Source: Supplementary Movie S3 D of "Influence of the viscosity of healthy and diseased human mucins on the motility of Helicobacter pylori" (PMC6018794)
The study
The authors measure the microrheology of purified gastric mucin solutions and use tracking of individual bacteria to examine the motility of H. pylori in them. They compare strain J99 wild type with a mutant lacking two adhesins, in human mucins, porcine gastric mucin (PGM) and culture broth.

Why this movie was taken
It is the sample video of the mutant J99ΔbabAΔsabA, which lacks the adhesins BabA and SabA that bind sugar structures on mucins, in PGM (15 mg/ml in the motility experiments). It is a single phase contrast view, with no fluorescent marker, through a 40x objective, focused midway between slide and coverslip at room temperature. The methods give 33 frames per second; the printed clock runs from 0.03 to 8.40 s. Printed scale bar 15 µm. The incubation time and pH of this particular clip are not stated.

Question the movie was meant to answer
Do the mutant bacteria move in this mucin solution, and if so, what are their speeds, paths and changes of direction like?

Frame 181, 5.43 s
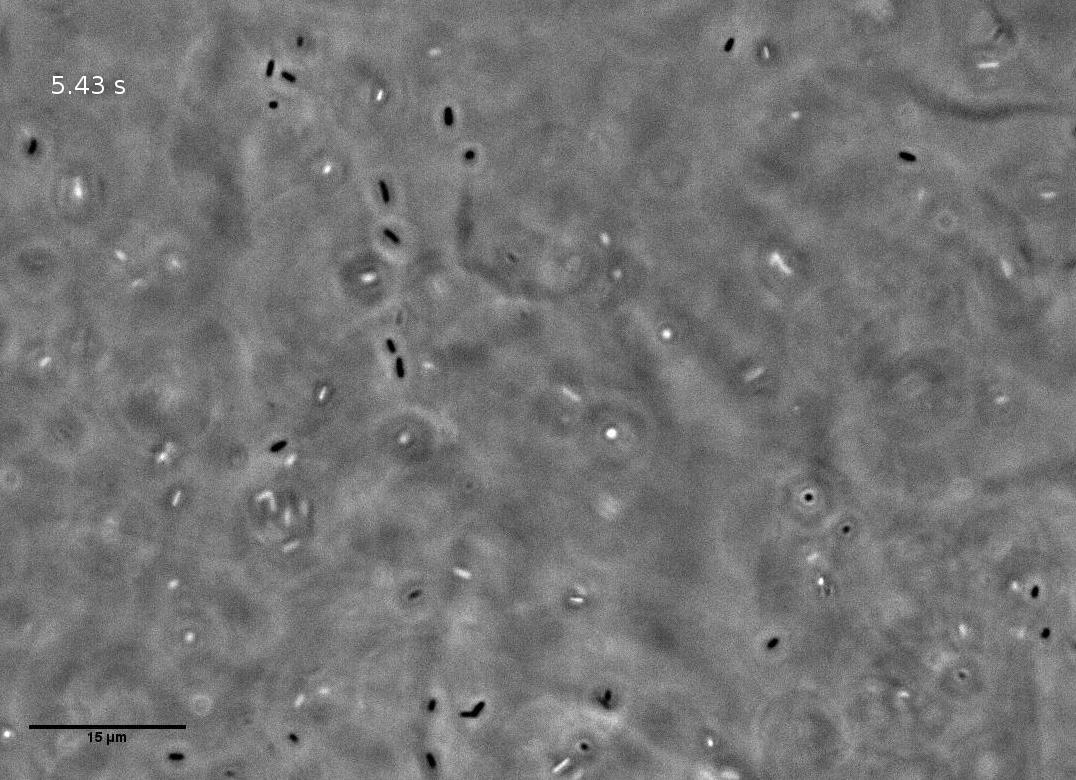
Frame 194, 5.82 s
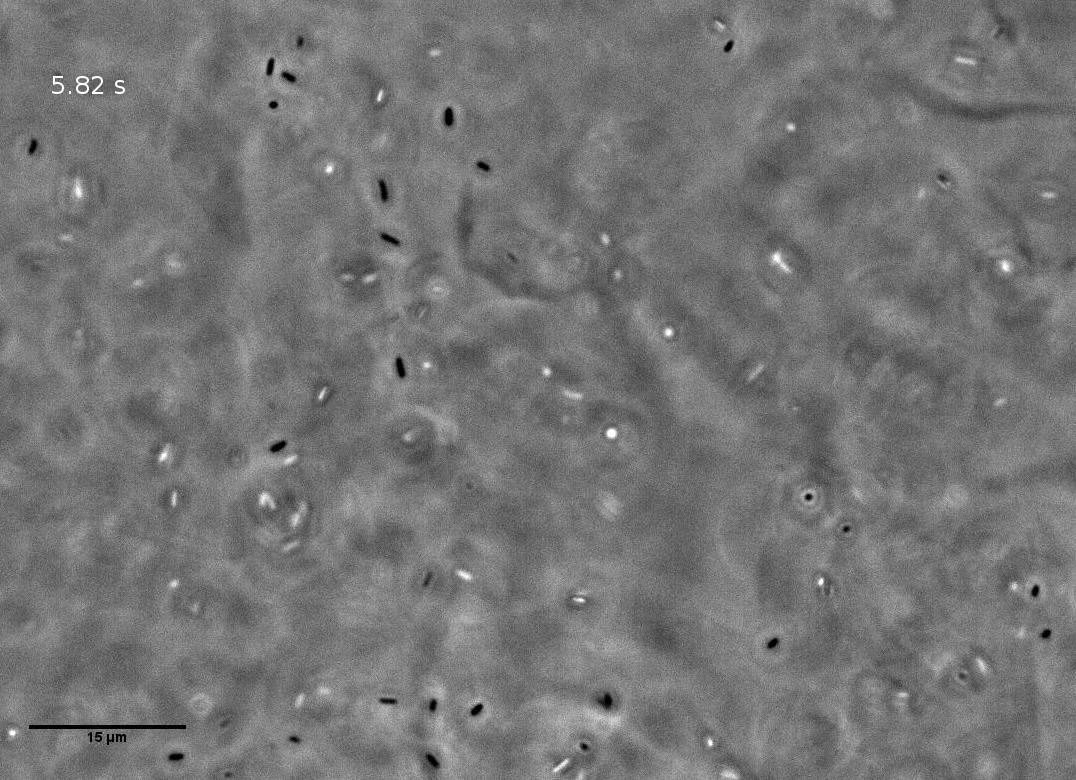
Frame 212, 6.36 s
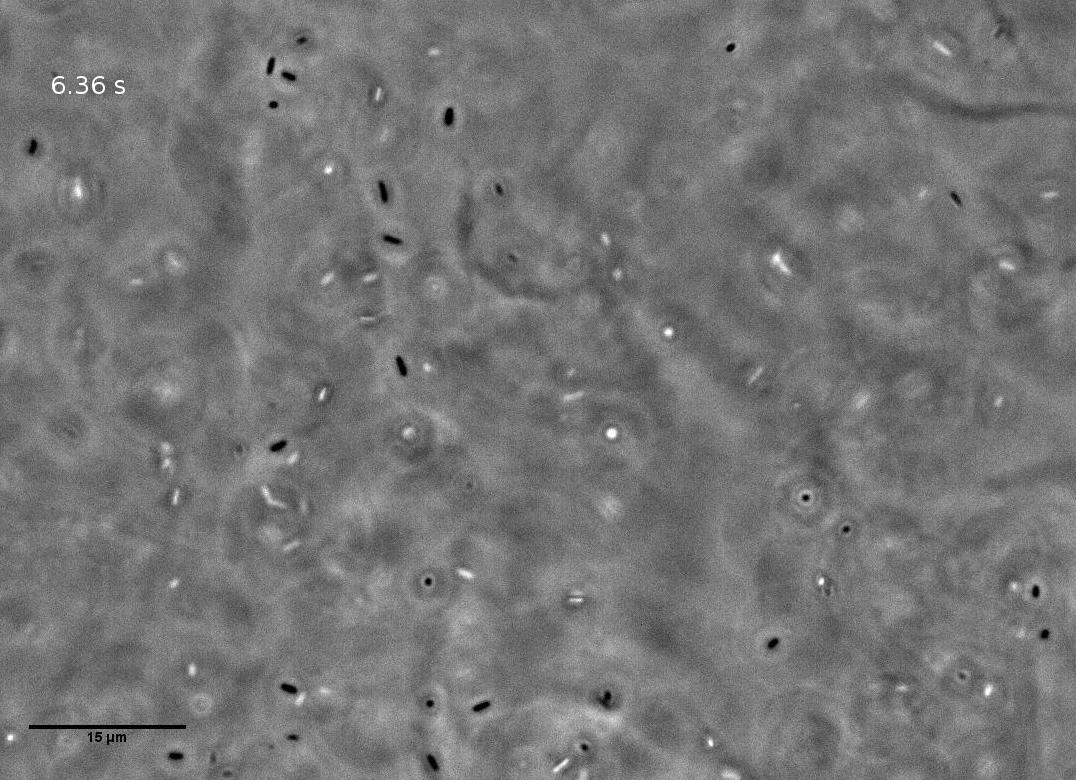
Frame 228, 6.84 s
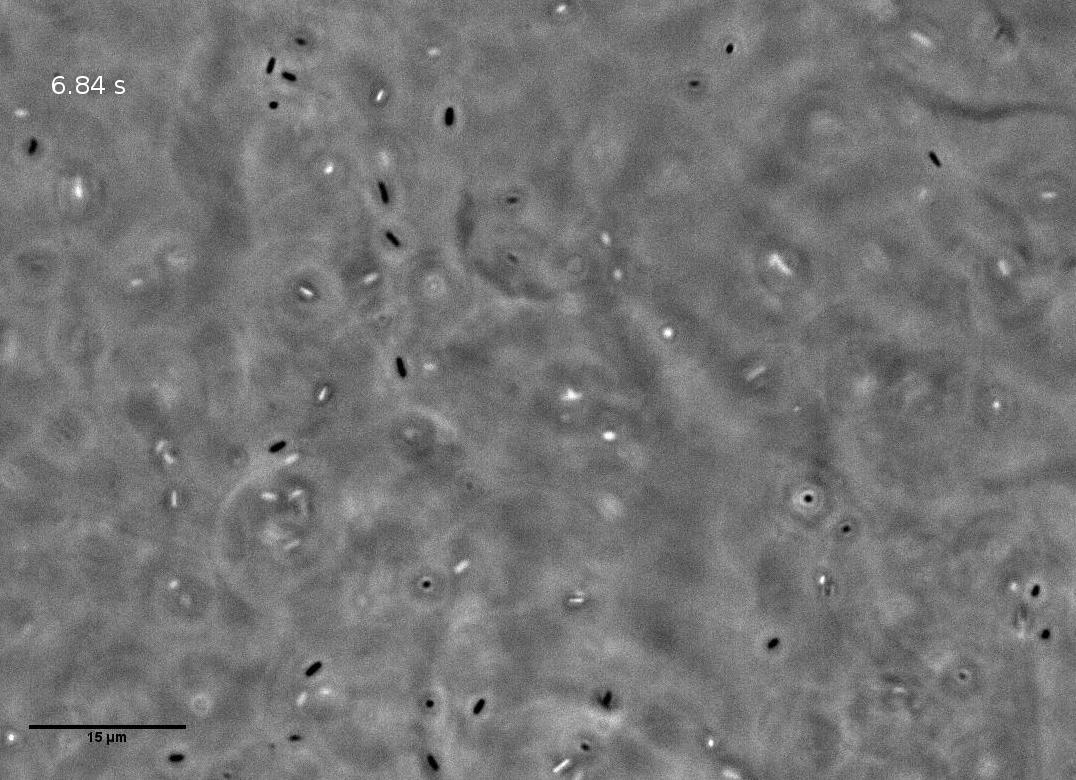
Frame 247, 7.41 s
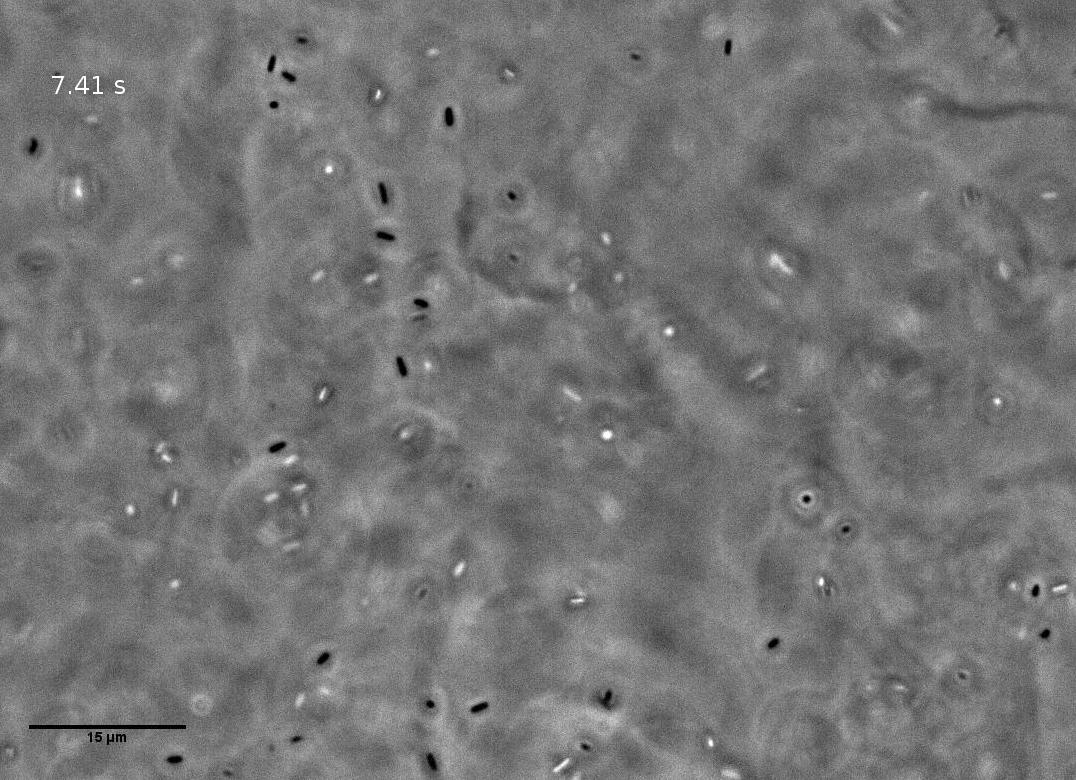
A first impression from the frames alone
A parked cell swings when a swimmer arrives and returns to its old angle after it leaves. Seen: this rod keeps nearly one diagonal orientation from the start to about frame 184. As a second bright cell comes within about a body length (frames 192-208), the rod turns toward horizontal, then appears to lean the other way (frames 212-216). The two images merge (frames 224-232), the swimmer leaves upward, and by frame 240 the rod is back near its first angle. Inference: the swimmer may push it by contact or flagellar flow, and the mucin may act as an elastic cage that restores the angle. That would make one cell a local probe of gel elasticity, which a purely viscous fluid would not give. The notes report only that the neighbour stayed put. Caution: in the merged frames the reversed tilt could belong to the swimmer.

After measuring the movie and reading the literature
A passing swimmer may turn a parked bacterium
In pig stomach mucin, one nearly motionless H. pylori cell turned by about 55 degrees while a swimmer hovered beside it and came back as the swimmer crossed it and left, but it later turned past its old angle and stayed there, and the same link was not found in other movies, so neither a general effect nor elastic recoil of the mucin is shown.

Two limits come first. The link between swimmers and turning of parked cells passed in 1 of 3 movies tested, and elastic recoil, the first reader's main idea, was not established.

What is seen concerns one rod. It lay almost still for 184 frames (5.5 s), its angle between 20 and 44 degrees. A swimmer then came in from the upper left. As their separation fell from 5.6 to about 2 um, the rod turned from 31 degrees to level, its near end and its centre moving away. It went on to about -20 degrees at frames 213-216. The two bodies are separate spots until frame 222, so the reversed tilt is the rod's own. The swimmer then crossed the rod, reversed and left upward, and the rod came back to 37 degrees by about frame 256.

It did not settle. From frame 262 it turned on to about 60 degrees, as a blurred cell crossed it, and stayed there to the end. So 2 of 2 large turns coincide with a passer. Of the 62 degrees of first return, about 44 came while the swimmer was close or on top; only 18 followed separation. The absence of a later return covers only 0.4 s with the passer still near, so it is weak evidence against elasticity.

The wider counts are mixed. In this movie 26 of 35 rods turned more with a swimmer near, and a time-shift test gave p 0.007, uncorrected. In wild type in PGM it was 11 of 22, and in mutant broth 7 of 10; both time-shift tests were negative. Large swings here were hardly enriched near swimmers (29 of 43 against 60% expected), 12 of 43 had no in-focus swimmer within 80 px, and only 14 of 40 came back. Blurred swimmers are not tracked, and broth drifts, so these controls are imperfect.

For this rod, flow from the swimmer, perhaps with contact at overlap, is the likeliest cause (about 0.65); chance or the cell's own flagella remain real rivals (about 0.25). Cause and mechanism are inferred. The source paper gives the bulk relative: beads diffuse 7.9 times faster with this mutant in PGM. Among papers opened, single colloids moved by Serratia are the nearest event, then tracers moved by algae; stuck H. pylori rotating by themselves in PGM are also known. What is left as new is one case. Beads beside parked cells, depth information and longer pauses after each passer would decide.

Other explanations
1) Chance, or wobble of a poorly held cell driven by its own flagella: about 0.25. For: 12 of 43 swings over 20 deg in this movie and 8 of 29 in WT PGM had the nearest in-focus swimmer at least 80 px away; the event was picked because it looked striking. Against: 5.5 quiet seconds, then two turns each with a passer. 2) Elastic mucin cage as the main cause of the return (a separate question from the swing): about 0.1. For: about 18 deg returned after separation; PGM is viscoelastic. Against: about 44 of 62 deg returned with the swimmer close or on top; the starting angle was itself drifting; after the second passer there was no return in about 0.4 s (short, and the passer was still near); only 14 of 40 scorable swings here and 8 of 29 in WT PGM came back to within a third. Broth gave 2 of 24, the direction elasticity would predict, but it has about 39 px of drift and loosely held cells, so it is not a fair control. 3) The tilted object is the swimmer: excluded for f188-222 (separate spots), open for f223-232. 4) Halo of the defocused cell biasing the fit: possible at f258-266; it does not explain the first swing or the lasting 60 deg. 5) A reversing swimmer undoing its own flow: poorly supported, because the rod turned the same way on the swimmer's way in and out and the paths differ. The remaining about 0.1 on the swing is shared by 3, 4 and unseen causes.

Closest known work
Nearest opened: PMC11509676 (passages): single colloids among swimming Serratia are moved in loops without contact and pushed at contact; same kind of one-to-one event, but beads, translation, air-water interface, no mucin. PMC4992151 (passages): algae move tracers in loops and entrain them at contact. PMC6018794 (source, opened): bulk enhanced bead diffusion in this preparation. PMC10673263 (same group, passages): stuck J99 cells in PGM rotate in place, self-driven, which supports rival 1. Seen as abstracts only: PMC9400583 (active probes in rod suspensions), PMC10503537 (mucus elasticity and collective motion). Left as new: only the case, rotation of one parked H. pylori cell in PGM timed to a passing swimmer.

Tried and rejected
Single-rod fit failed in the overlap (f223-231 gave angles up to 180 deg); replaced by a two-object fit. One earlier version printed nothing. Pooled near/far tests gave p 7e-7 here and 3e-5 in WT PGM, 0.3 in mutant broth and 0.06 in WT broth; windows are correlated, so the time-shift test is preferred. Its first run here gave p 0.004 before crashing, the rerun 0.007; neither is corrected for three movies. The null mean is above zero, so rods in busy places turn more whatever the timing. Swing counts are rough: some are tracking errors (one change of -176 deg), and in the rod list the distance to the swimmer is lost for parts of the event. Not done: exponential fit of the return (mostly inside the overlap, then cut off by the second passer), a count of all defocused passes of this rod in the quiet period, tracking of defocused swimmers, analysis of the two HM3NG movies. The dip at f20-38 could not be tied to a swimmer. No calls remained for these on revision.

